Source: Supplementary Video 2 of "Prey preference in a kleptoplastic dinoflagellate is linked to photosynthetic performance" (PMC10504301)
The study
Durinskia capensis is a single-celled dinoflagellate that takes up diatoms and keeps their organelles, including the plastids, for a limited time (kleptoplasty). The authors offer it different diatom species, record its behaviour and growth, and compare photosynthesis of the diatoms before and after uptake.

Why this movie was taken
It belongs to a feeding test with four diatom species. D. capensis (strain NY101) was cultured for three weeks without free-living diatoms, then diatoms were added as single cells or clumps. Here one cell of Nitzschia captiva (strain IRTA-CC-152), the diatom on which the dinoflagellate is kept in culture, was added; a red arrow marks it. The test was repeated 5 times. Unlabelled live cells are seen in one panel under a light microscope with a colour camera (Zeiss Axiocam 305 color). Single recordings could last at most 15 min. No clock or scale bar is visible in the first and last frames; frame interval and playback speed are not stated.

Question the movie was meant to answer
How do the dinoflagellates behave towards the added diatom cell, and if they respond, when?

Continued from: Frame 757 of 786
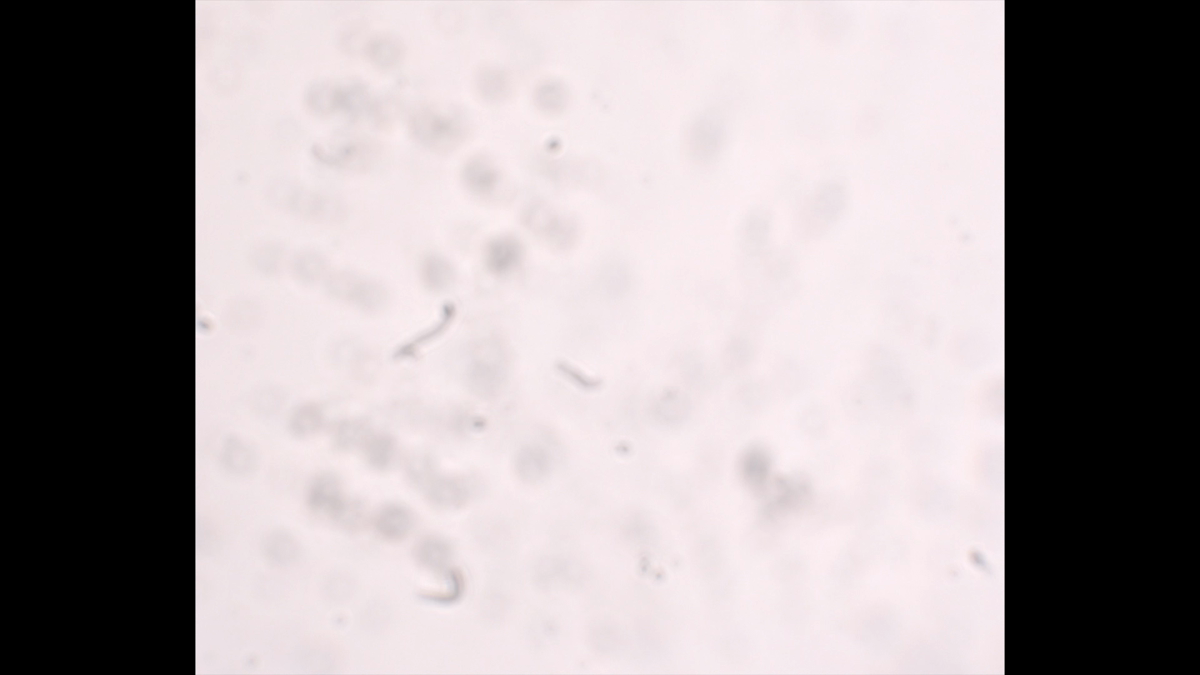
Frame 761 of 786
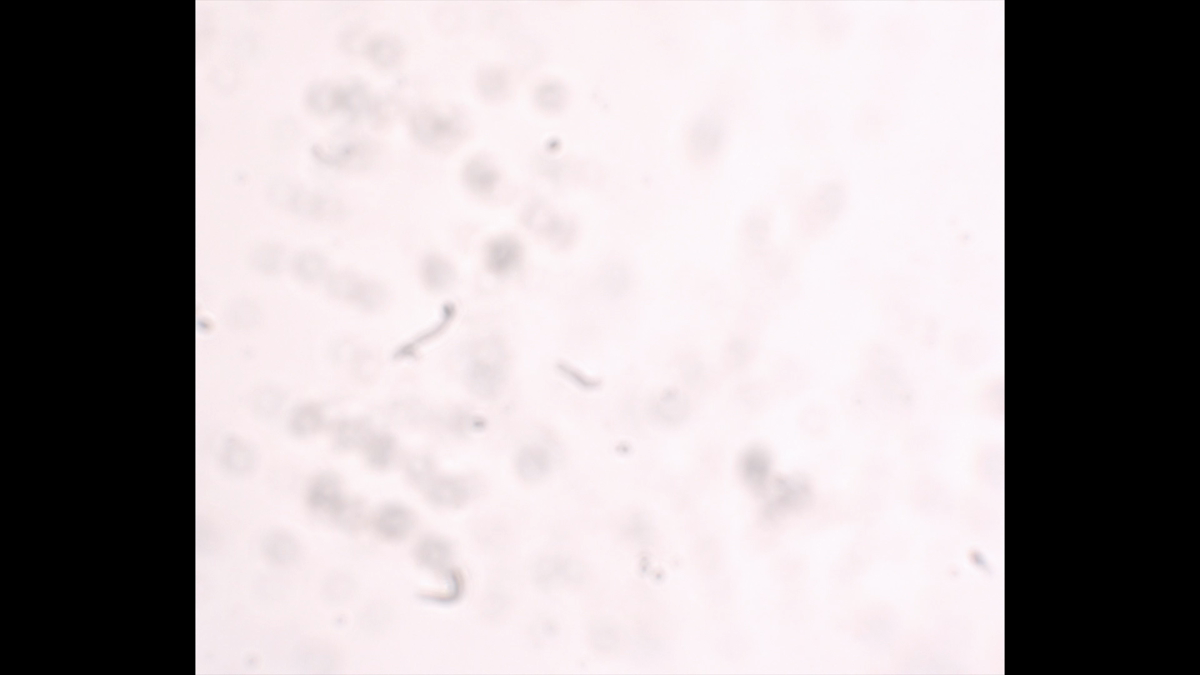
The dinoflagellates are still out of view, so the interval adds nothing about feeding. Every blurred disc, including the darkest ones and the small clump, keeps its place and spacing while only the light rises, so the slight fading of the discs is not a loss of pigment or cell contents.

This stillness is informative because free swimmers had changed place within an even shorter span before. None of the discs jiggles, turns or leaves, which fits debris on another surface and not swimming *Durinskia*. It does not show that the population has stopped swimming, because the layer that holds it is no longer in focus.

Neither the captor, its companion nor the *Nitzschia* can be identified, so nothing further can be said about the prey.

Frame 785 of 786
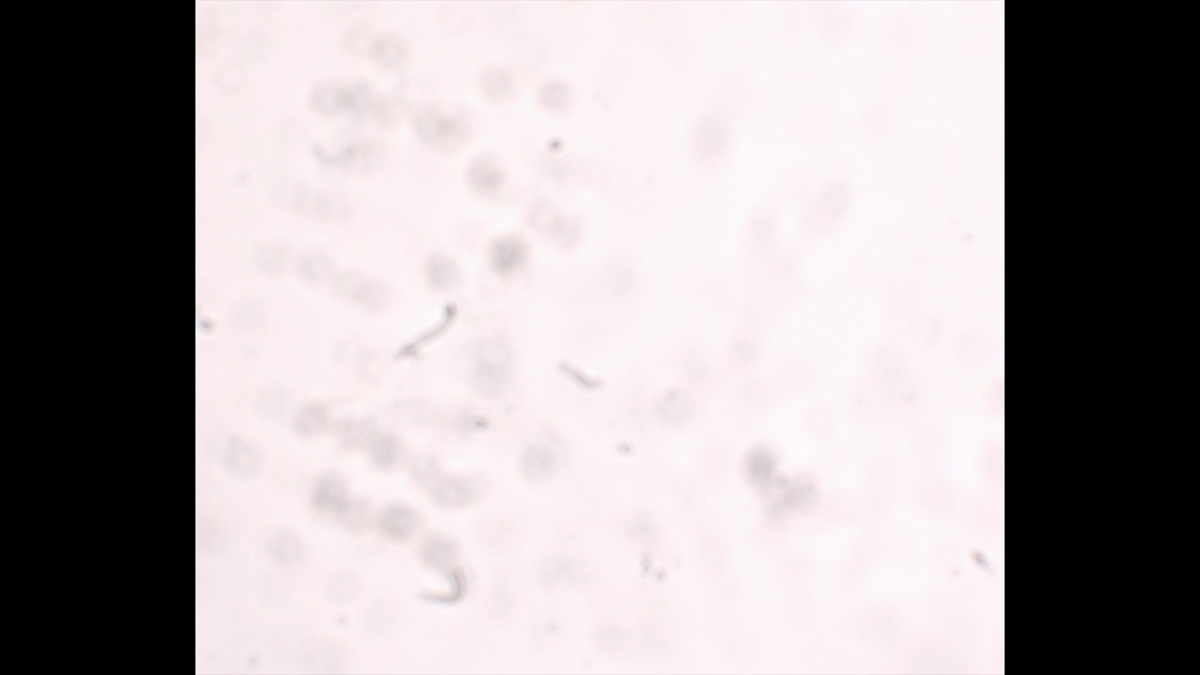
The dinoflagellates show no recognisable swimming, contact or feeding as the movie ends. The blurred discs creep together by a small fraction of their width without changing their spacing, and the fibres and specks shift less in the same direction, so this is a slow drift of layers at different depths rather than cell movement. The drift also shows that the image is not frozen. The swimming population has simply left the focal plane.

The captor, its companion and the *Nitzschia* remain unidentifiable. The earlier views therefore carry the answer: dinoflagellates brushed the diatom several times, gathered loosely around it, and one made lasting contact only after roughly the first 60% of the movie; a second later stayed beside it. That supports an attack with, at most, modest recruitment. Chemical attraction is plausible but unproven, and withdrawal of the diatom's organelles was not seen.

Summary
*Durinskia capensis* must keep attacking diatoms because the plastids it takes from them are temporary; in earlier work it withdrew the organelles through a peduncle and left the frustule (PMC6642167). Its cells swim on long, winding or looping paths, stop, and meet food or one another. The added *Nitzschia captiva* was no passive particle: from the start until capture it crept, paused and reversed, which fits raphe-driven gliding. Swimmers touched it briefly without holding on, around frame 175 and several times between frames 361 and 421, twice apparently knocking it round. Between about frames 425 and 491 dinoflagellates loitered around it more than elsewhere. At frames 491 to 493 one pigmented cell came up to one end and stayed. Captor and prey turned and crept until about frame 563, then remained almost in place. Swimmers visited from about frame 580, and a second cell stayed beside the captor, on the diatom's side, from about frame 613 through frame 751. The diatom was still outside and pigmented at frame 743, then covered again by the captor. Throughout, cells gathered and dispersed elsewhere. From about frame 755 the view itself changed, so later frames do not report feeding. Times are frame numbers only, because no clock is visible.

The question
The movie answers this largely. Most dinoflagellates did not visibly respond to the diatom. After brief touches and loose gathering, one made sustained contact about 63% of the way through the movie and kept it while in view. This is probably an attack. The companion suggests modest later recruitment, but no crowd formed. The onset in minutes cannot be read from the frames, since frame interval and playback speed are not given; the authors' caption puts the start of attack within 6 minutes. Chemical attraction before contact and the capture mechanism remain unproven, and withdrawal of organelles was not seen. Another movie of the study shows an attacking captor likewise shifting along and over its diatom, so a hidden diatom is not a swallowed one. One diatom in one recording cannot separate prey detection from chance collision.

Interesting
1. The diatom moved and reversed before capture, and at times glided toward loitering predators (frames 325–425). Prey motility may therefore set encounter rate. I am fairly confident of gliding, but not of its effect. Test: compare capture times for gliding diatoms and diatoms immobilised with an actin inhibitor, washed out before the predators are added.

2. Cells touched the diatom and left, then loitered around it, and only then did one hold on. Cell cover near the diatom rose to about three times that at typical places just before capture (frames 425–463). Bumps may make the diatom leak a cue, or one chance cluster may have drifted there. Confidence is moderate for the gathering and low for its cause. Test: track swimmers around intact, damaged and killed diatoms, and offer diatom extract from micropipettes.

3. Dinoflagellates repeatedly gathered and dispersed away from the diatom, some around granular specks (frames 155, 239, 721–749). Debris may release an intermittent cue, or cells may attract one another, perhaps for mating. I am confident that gathering recurs, but not of its cause. Test: add washed debris or inert beads, and follow paired cells for fusion with nuclear staining.

